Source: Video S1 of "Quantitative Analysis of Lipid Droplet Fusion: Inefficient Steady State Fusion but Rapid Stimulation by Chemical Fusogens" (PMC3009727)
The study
The authors use quantitative live microscopy to follow lipid droplets, the organelles that store neutral lipids, in fibroblasts and adipocytes, and ask how the droplets behave and interact with one another.

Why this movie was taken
It is part of the basic description of droplets under normal growth conditions, with no test drug added. It shows a living mouse embryonic fibroblast, a cell type chosen for its very thin cytoplasm. The cell was fed oleic acid to increase the number and size of droplets (overnight in the caption, 2 h in the text). Bodipy 493/503 (green) stains the neutral lipid core of the droplets. Coloured lines are software tracks of individual droplets, running through time from blue to white; complete tracks are already drawn in the first frame. A white ellipse in the first frame is labelled as the nucleus. Single panel; volume-rendered confocal z-stacks, one every 30 s, with the printed clock running from 0 to 29 min. Scale bar 5 µm.

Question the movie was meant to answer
How do individual lipid droplets move over half an hour, and how do neighbouring droplets behave towards one another?

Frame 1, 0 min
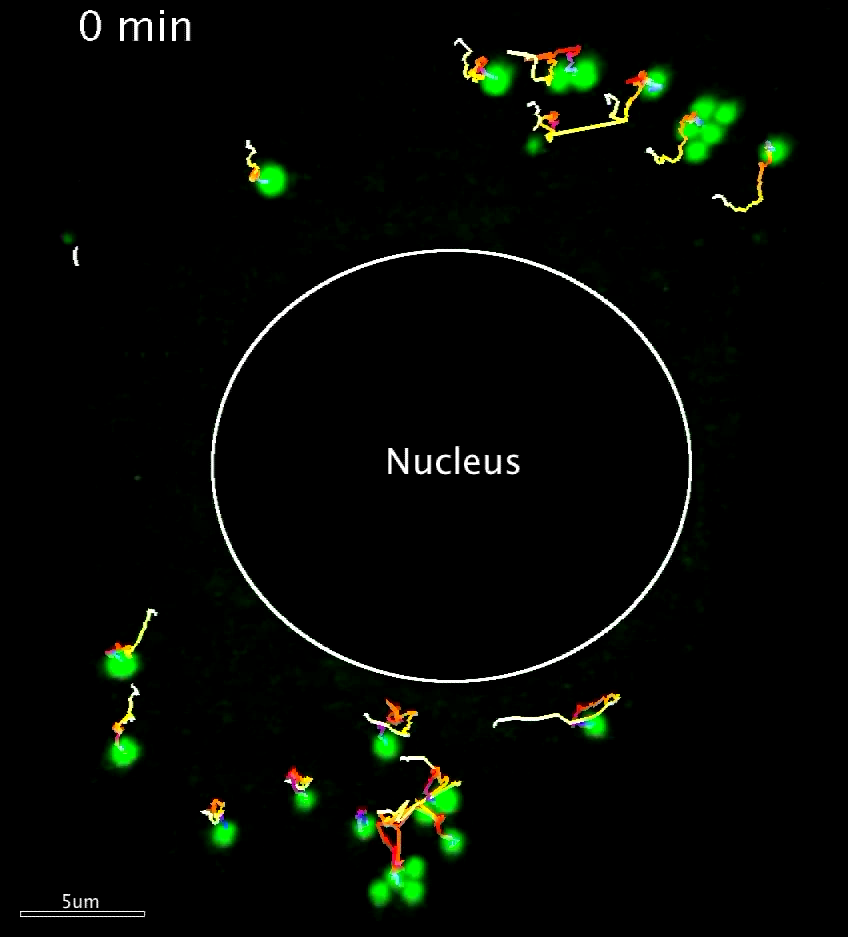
This fibroblast is storing a surplus of fatty acid. It esterifies the supplied oleate, mainly into triacylglycerol, which from other work is made by enzymes of the endoplasmic reticulum and packed into droplets: a neutral lipid core, reported here by Bodipy, under a phospholipid monolayer carrying proteins. Storage buffers the cell against toxic free fatty acid and keeps fuel and membrane precursors available. Elsewhere, droplets have been seen to jostle within crowded cytoplasm, ride microtubule motors, cluster, and sometimes exchange or merge their lipid. The recording asks which of these behaviours occur in an unperturbed cell.

The cell is already loaded: roughly two dozen droplets, most about 1 µm across, lie in the thin cytoplasm around the nucleus, mainly on two opposite sides. Some are solitary, while others touch as pairs, a compact group of four and a group of about five. They still have separate outlines, so contact has not meant immediate merging.

The pre-drawn tracks preview the next half hour: most are compact and tangled, suggesting confined jostling, while a few include directed-looking stretches of several micrometres, possibly motor-driven. One long straight segment between neighbouring droplets could instead be a tracking jump. Clusters seem to share tracks, so their members may be followed as one object.

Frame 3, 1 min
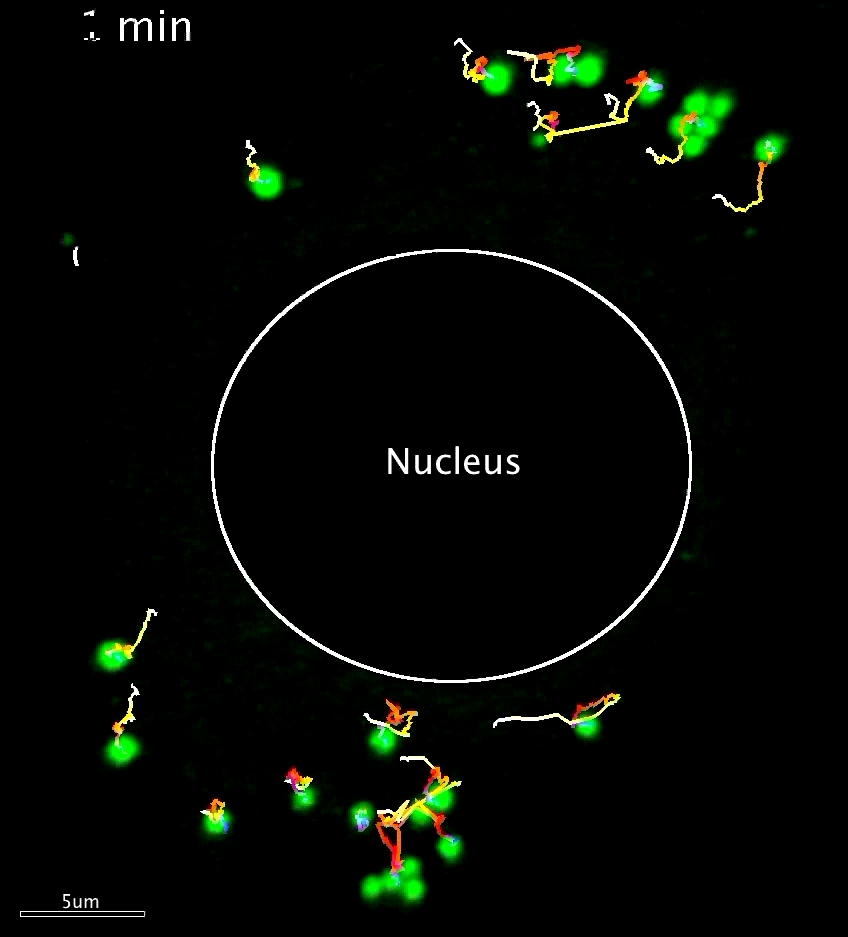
Over this minute the droplets mostly jostle within their local cytoplasm, and none makes a long run. Most shift about 0.5 µm or less. In starved cells elsewhere, droplets ran along microtubules at about 0.14 µm/s, or roughly 4 µm in 30 s [PMC10582609], so this looks more like stirring and tethering by cytoskeleton, ER and other organelles, although 30 s sampling could miss a brief out-and-back excursion. Many droplets share a small component in the same direction, probably whole-cell or stage drift. The touching pair shares only part of it and slides sideways against it, so drift does not explain everything.

The group of about five shifts roughly 0.3 µm and keeps its arrangement. That fits physical coupling, but shared drift would look similar. The compact group of four on the opposite side of the nucleus loosens: its outer droplet draws slightly away and three of the four fall into a row, so contact there seems to leave some slack. No droplets visibly merge or change size, as expected if their intact phospholipid monolayers keep the lipid cores apart.

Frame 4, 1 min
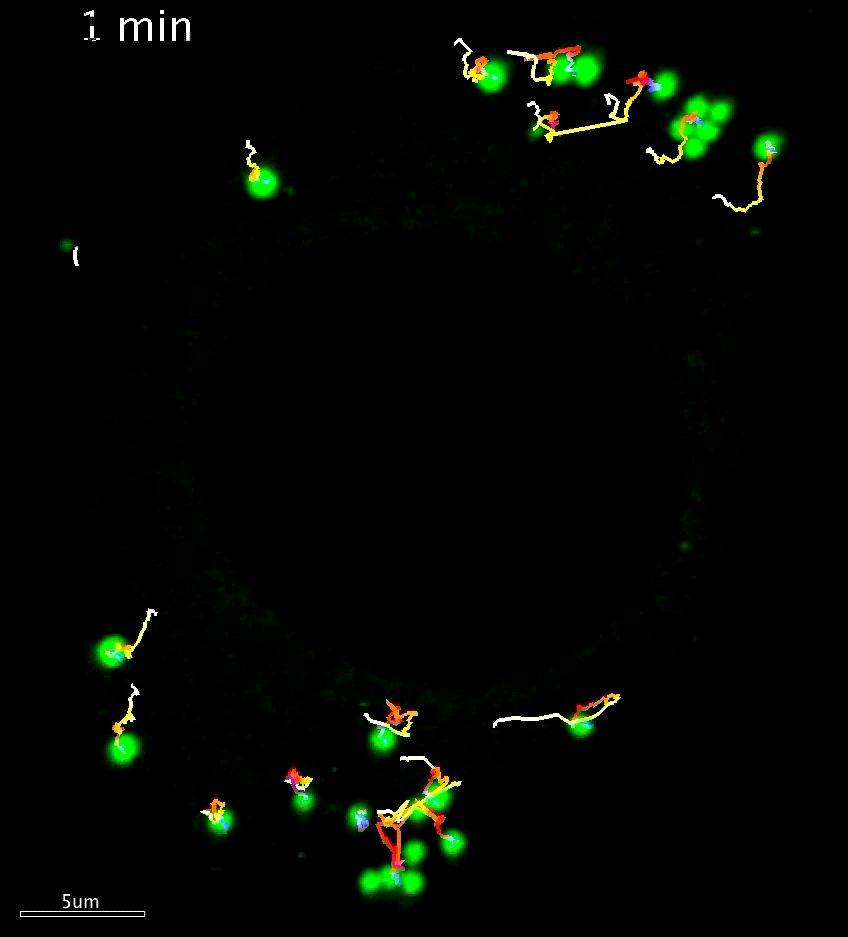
Two droplets now move independently of their neighbours, showing that a droplet's partners can change within about 30 s, even while most of the population only jostles. In the group of four, the droplet outside the row shifts roughly 0.6 µm toward the nearby pair, opening much of the space between it and the other three. On the other side of the nucleus, a solitary droplet moves a similar distance toward the group of five without touching it. Nearby droplets move much less, so whole-cell drift cannot explain either step. A brief motor pull, or a push from moving ER or cytoskeleton, could; one step cannot tell these apart.

The departing droplet leaves intact and without obvious size change, so its apparent contact was reversible, or it was merely overlapping at another depth. The group of five shifts slightly but keeps its arrangement, while the lone droplet beside it barely moves, modestly supporting physical coupling. Nothing merges.

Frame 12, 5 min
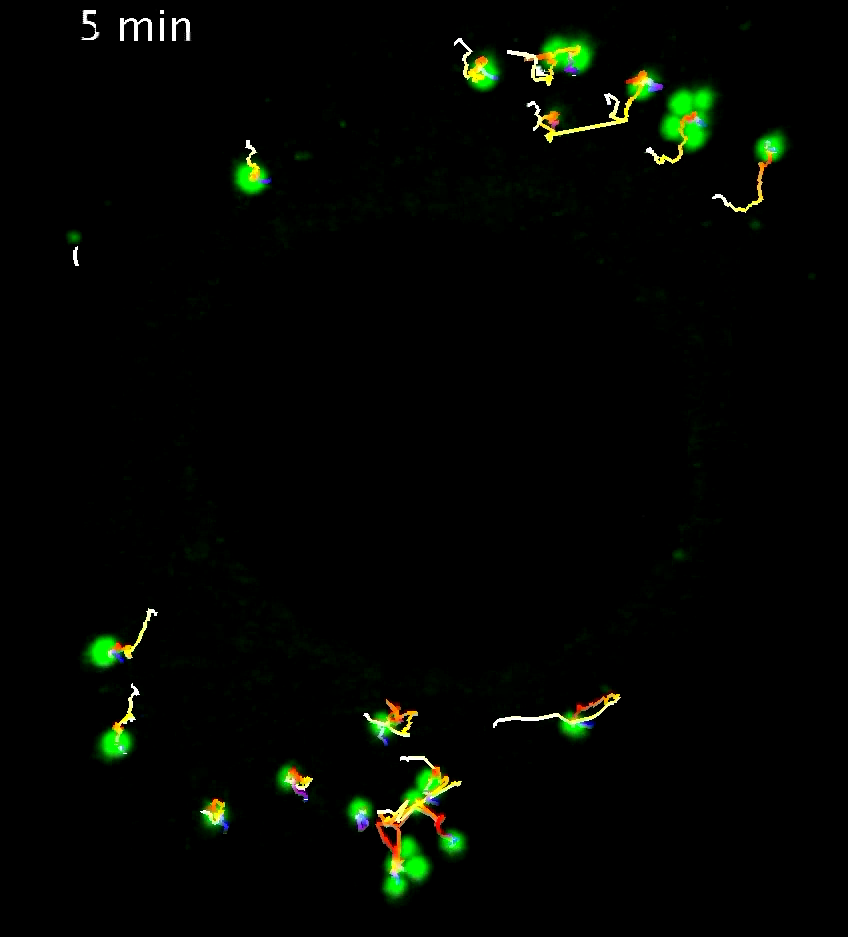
The droplets are now remodelling their contacts, mostly by short moves within a neighbourhood. The droplet that had stepped away from the row comes back against it by about 2.5 min, so that separation was temporary. The row itself then gives way: between about 4 and 5 min its outermost droplet shifts roughly 1 µm inward within 30 s and the others regroup beside the returned droplet, forming a compact foursome that then turns slightly. Such quick regrouping after minutes of little change suggests flexible tethers or a pull by a motor or moving ER, rather than a rigid bond, although droplet identities are uncertain at this spacing.

The group of five also tightens and rearranges, so it is less rigid than it seemed. Fewer outlines are distinct, but droplets overlapping in depth could explain that; fusion is not established.

A solitary droplet on the foursome's side of the nucleus makes a net move of about 1 µm, while others shift less, some hardly at all. Local forces therefore act in addition to any shared drift, and still no droplet makes a long run.

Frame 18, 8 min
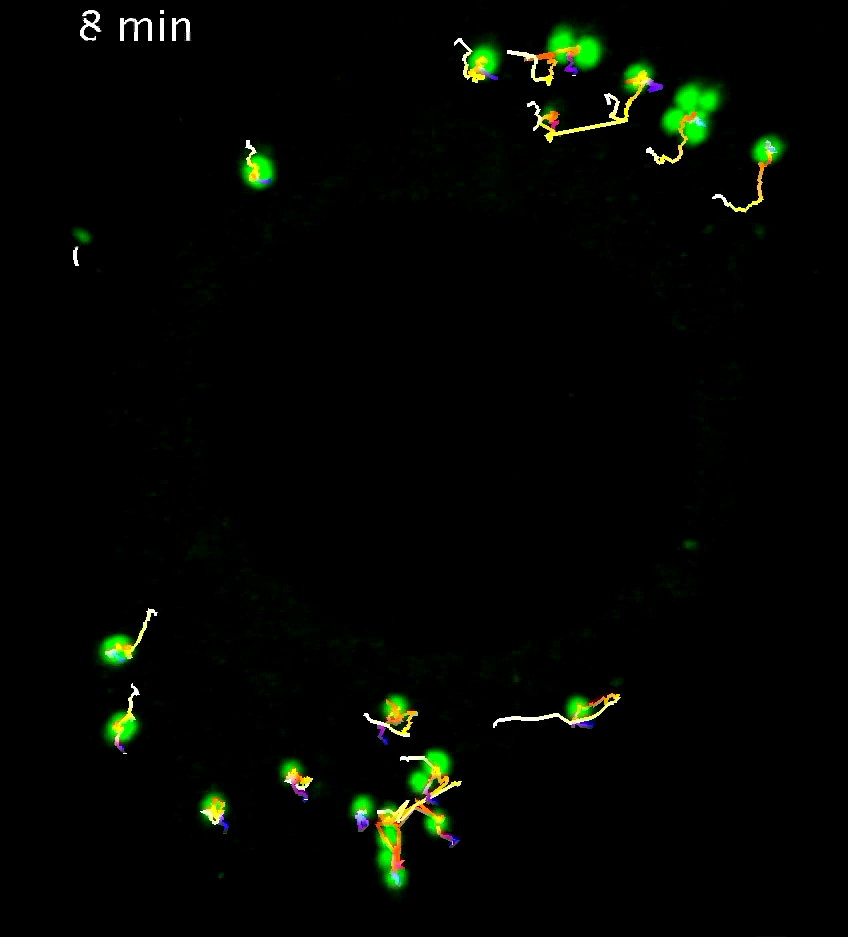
The droplets keep changing their local arrangement without pooling their lipid. By about 6 min the compact foursome opens into a chain, and it stays roughly linear despite small shifts. Its members therefore seem to roll or slide around one another while remaining neighbours, as expected of flexible links or shared confinement. All four cores are distinct as the chain forms. Later three stay clear, while the innermost is partly hidden by a drawn track but still seems to be present, so nothing here suggests fusion.

Between about 6 and 7 min, a droplet beside this group steps roughly half a micrometre toward it and the neighbouring pair, then stays close. A brief motor pull or moving ER or cytoskeleton could cause this, while the pause argues against a sustained run.

Most droplets on both sides of the nucleus also shift the same way, probably by cell or stage drift rather than transport toward the nucleus. The touching pair across the nucleus still shows two cores, and the group of five remains lobed, weakening any suggestion that its earlier tightening was fusion.

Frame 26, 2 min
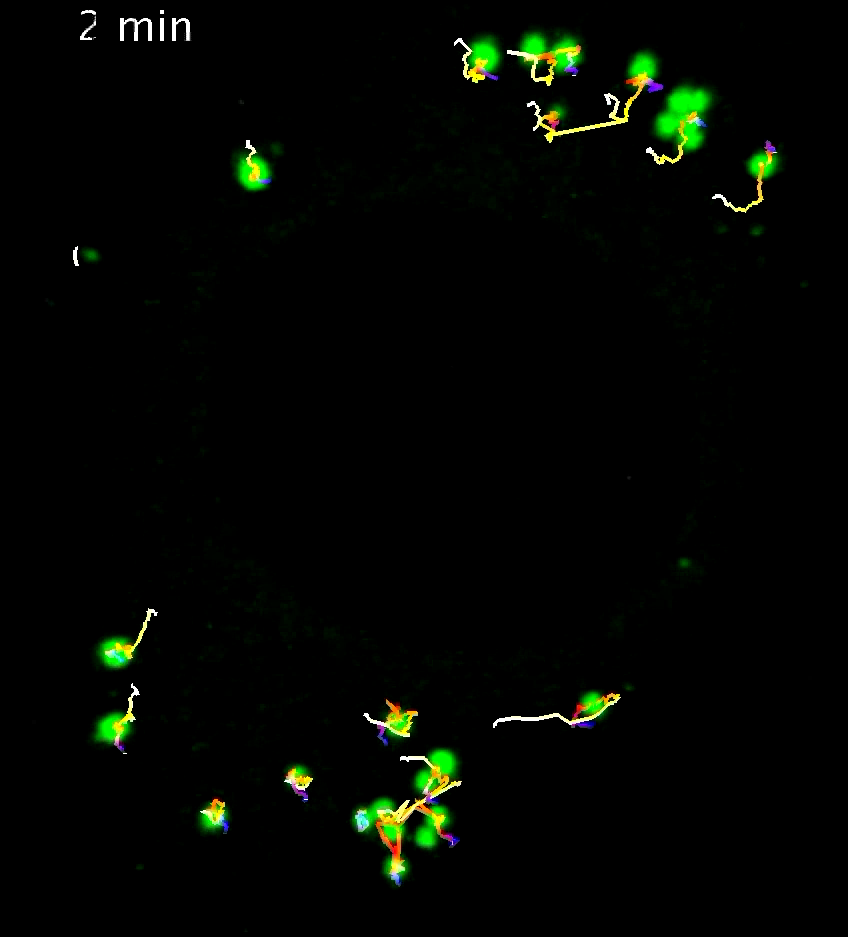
The clustered droplets are exchanging partners while keeping their lipid separate. (The printed clock has lost its tens digit, so this is 12 min.) The chain holds until about 10 min. Then, within about 30 s, its inner end bunches up, its outermost droplet is left behind a clear gap, and a droplet appears against the formerly single neighbour beside it, staying there for the next 2 min. Either a chain member hopped about 1.5 µm, probably by a brief motor or ER pull, or a hidden droplet came out from another depth. The hop is the simpler reading, because about eight cores are present in the whole cluster before and after it.

Across the nucleus, the touching pair parts between about 9 and 10 min, its centres going from about 1.0 to 1.7 µm apart, and it has only partly closed again, so that lasting contact was also reversible. The group of five stays together and lobed, suggesting firmer tethering or tighter confinement. Solitary droplets shift about half a micrometre or less in differing directions, too varied for shared drift alone.

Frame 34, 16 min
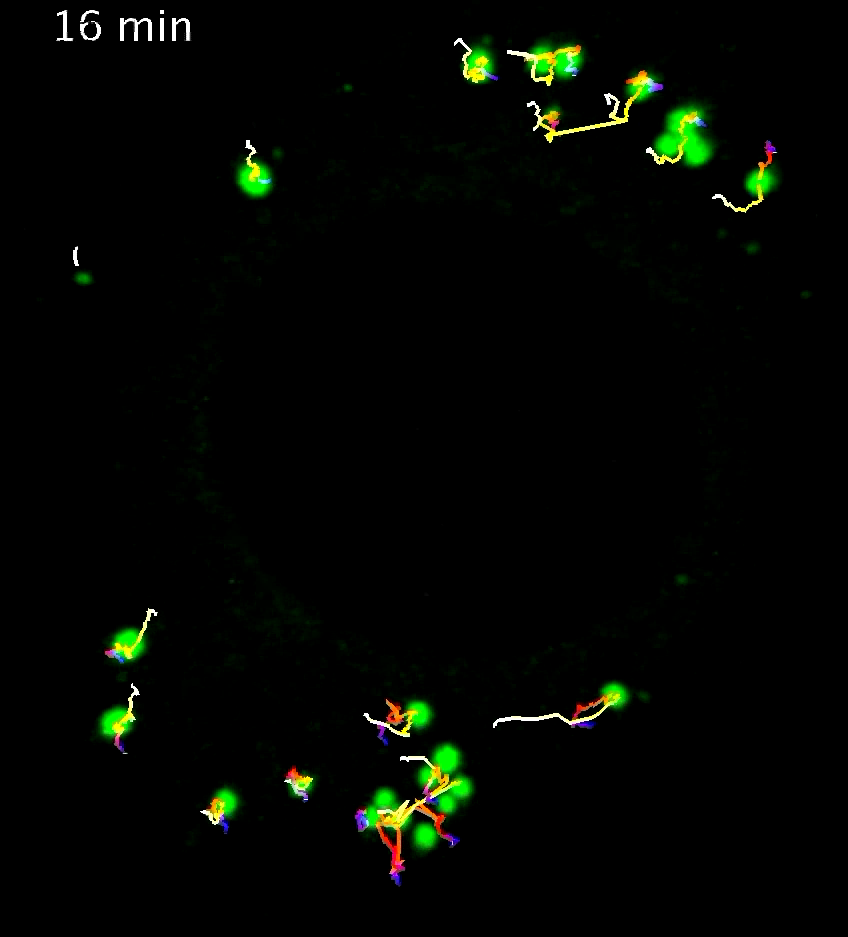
The clustered droplets relay to new neighbours in a burst. After small shifts until about 15 min, the two-droplet group beside the former chain moves about 1 µm toward the pair nearer the nucleus and reaches it by 16 min. At the same time, the stranded outermost droplet vanishes from its place and one appears trailing that group. Either it crossed about 1 µm, perhaps dragged along by a shared tether, or it rejoined the inner bunch while another droplet emerged from a different depth; spacing this tight leaves identities uncertain.

Several solitary droplets on this side drift toward the nucleus and sideways by about half a micrometre, while those opposite shift the other way. Simple whole-cell drift cannot explain that, so cytoplasmic flow, contraction or slight cell rotation may contribute.

Across the nucleus, the separated pair closes its gap again, still as two cores. The group of five compacts to about three visible lobes, as overlap in depth would produce, so fusion remains unproven.

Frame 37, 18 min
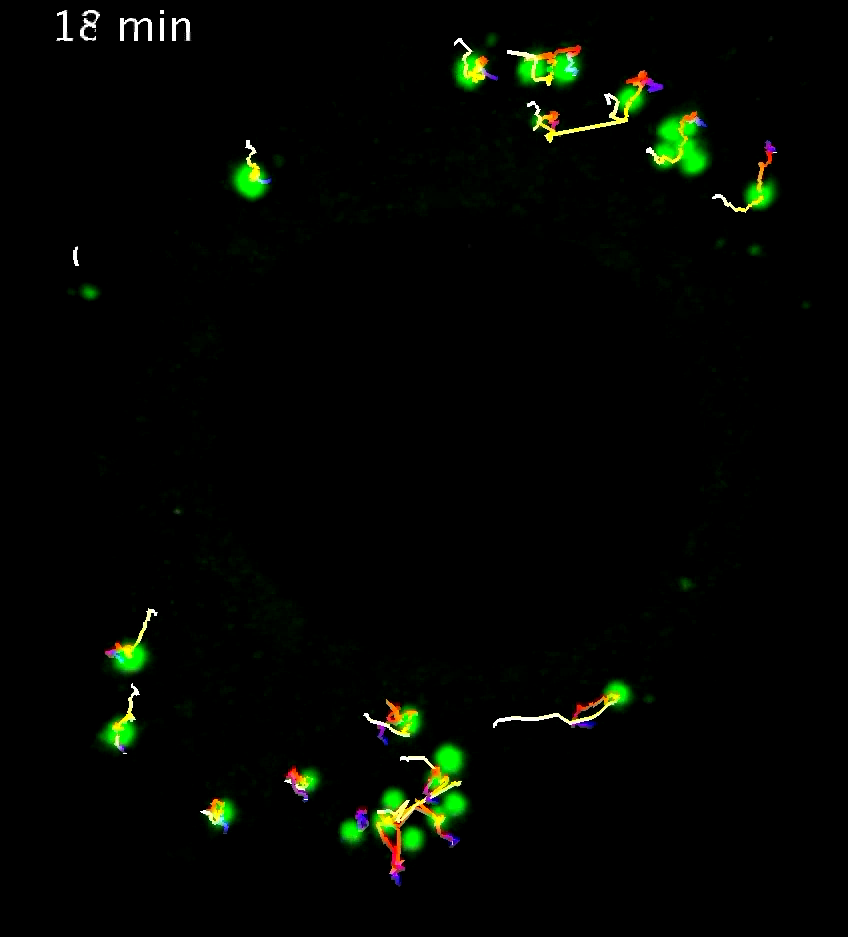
The cluster that had just crowded together is loosening again, so close packing has not locked its droplets into a lasting bond. Between about 16 and 18 min, one droplet on its edge works outward by roughly 1 µm and ends with a clear gap. It does this in three steps of growing size in a consistent direction, and part of the move is drift shared with its neighbours. This suggests gentle pulling by moving ER or cytoskeleton, or a slipping tether, more than a fast motor run.

The two droplets that had moved up to the pair nearer the nucleus retreat together by roughly 0.6 µm, partly undoing that relay. Other members move sideways, as if the group were turning and opening up. The separate cores that emerge further weaken fusion as the explanation for crowding.

Across the nucleus, the touching pair still has two cores and the group of five moves a little toward the nucleus as one three-lobed unit. Many solitary droplets on both sides share that direction, so some of this is probably drift.

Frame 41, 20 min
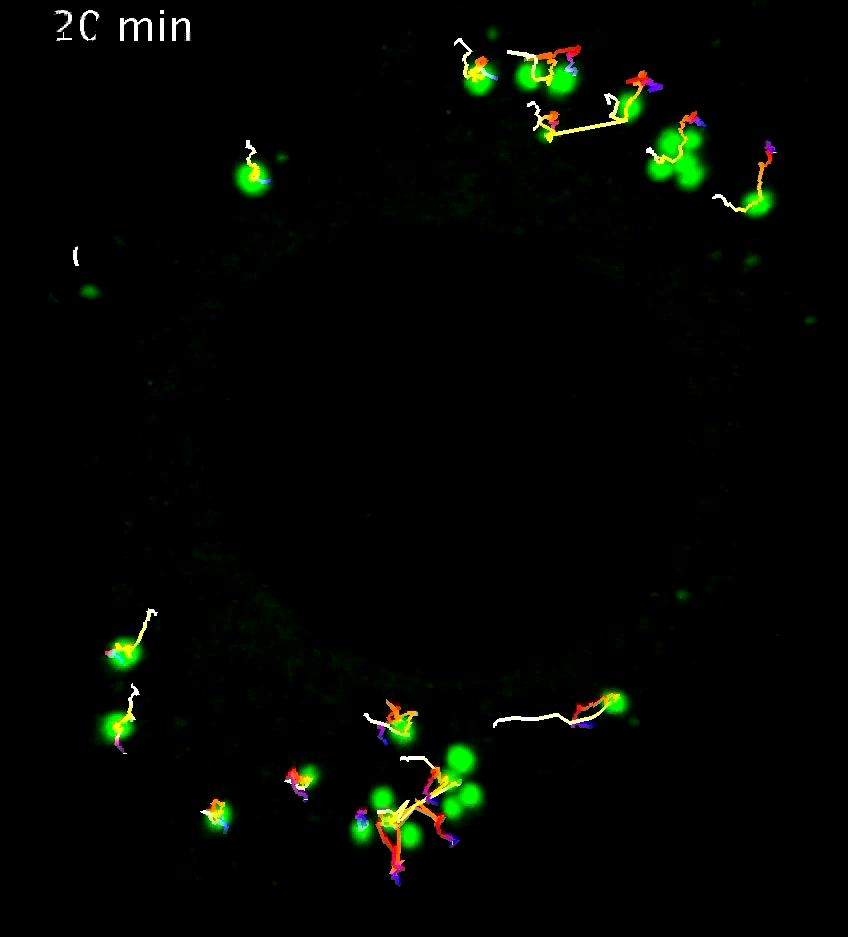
The large cluster is splitting into two looser subgroups, so its droplets are dispersing locally with their lipid still in separate cores. The edge droplet that had worked its way out reverses by about half a micrometre in the first 30 s and then stays near its neighbours. This weakens the idea of a steady outward pull and fits a slack tether or local jostling. On the opposite edge, the two droplets that had relayed together at 16 min remain a touching pair and move about 0.7 µm away from the rest, so the subgroups part while these partners keep their contact.

Across the nucleus, the group of five opens from three visible lobes to four, direct evidence that its earlier compaction was at least partly overlap rather than fusion. The touching pair keeps both cores.

That group and its neighbours shift about 0.3 µm in one direction. On the opposite side, the two solitary droplets nearest the nucleus move with it by a similar amount, while those farther out barely move or edge the other way. Local shear of the cytoplasm probably adds to the independent jostling.

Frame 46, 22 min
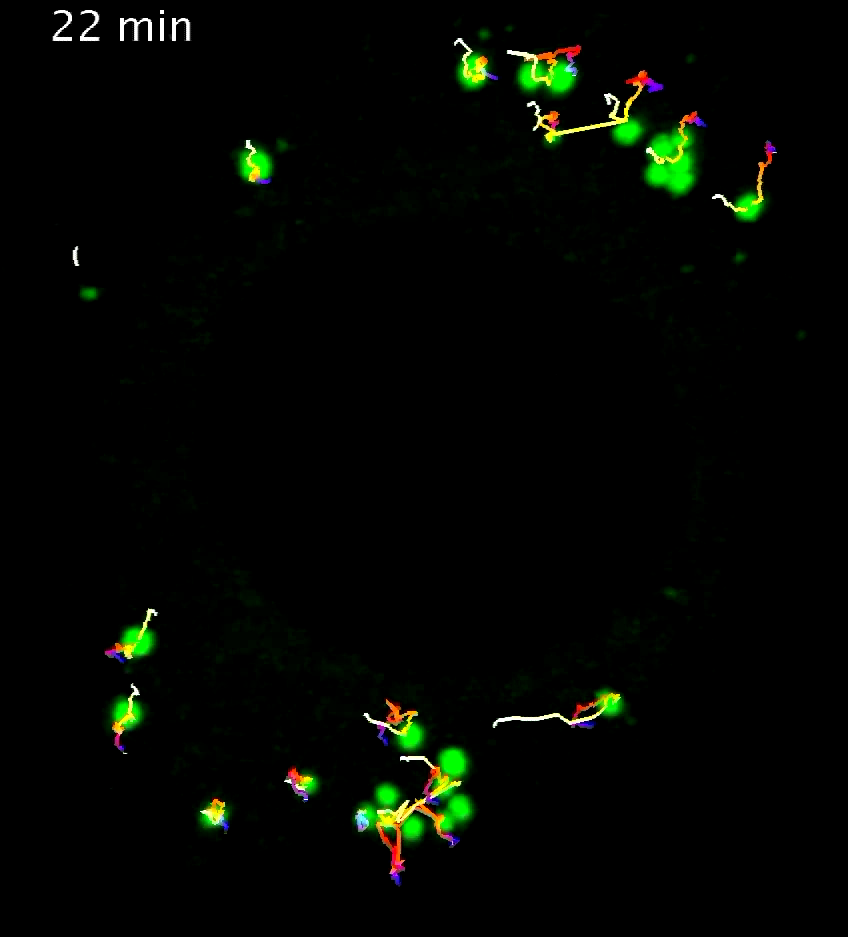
The two cluster subgroups are drawing back together, so the split at 20 min was another reversible loosening. Most of the narrowing comes in the last 30 s, as a pair of droplets on one side moves about 0.4 µm toward the others; their cores stay distinct. Slack tethers or a shared cytoskeletal or ER pocket could bring them back, without lasting attraction between the droplets.

Two solitary droplets farther along the nuclear flank move roughly 0.7 µm in parallel, in small steps, while two others between them and the cluster barely move. This suggests a local patch of cytoplasm is flowing or contracting and carrying both.

Across the nucleus, the solitary droplet lying between the touching pair and the group of five moves about 1 µm toward the nucleus, nearly half of it in the last 30 s, and the group shifts less and tightens, still lobed. The touching pair stays nearly still with two cores. Opposing inward movements make simple rotation a poorer explanation than local contraction or shear. Again, no fusion is visible.

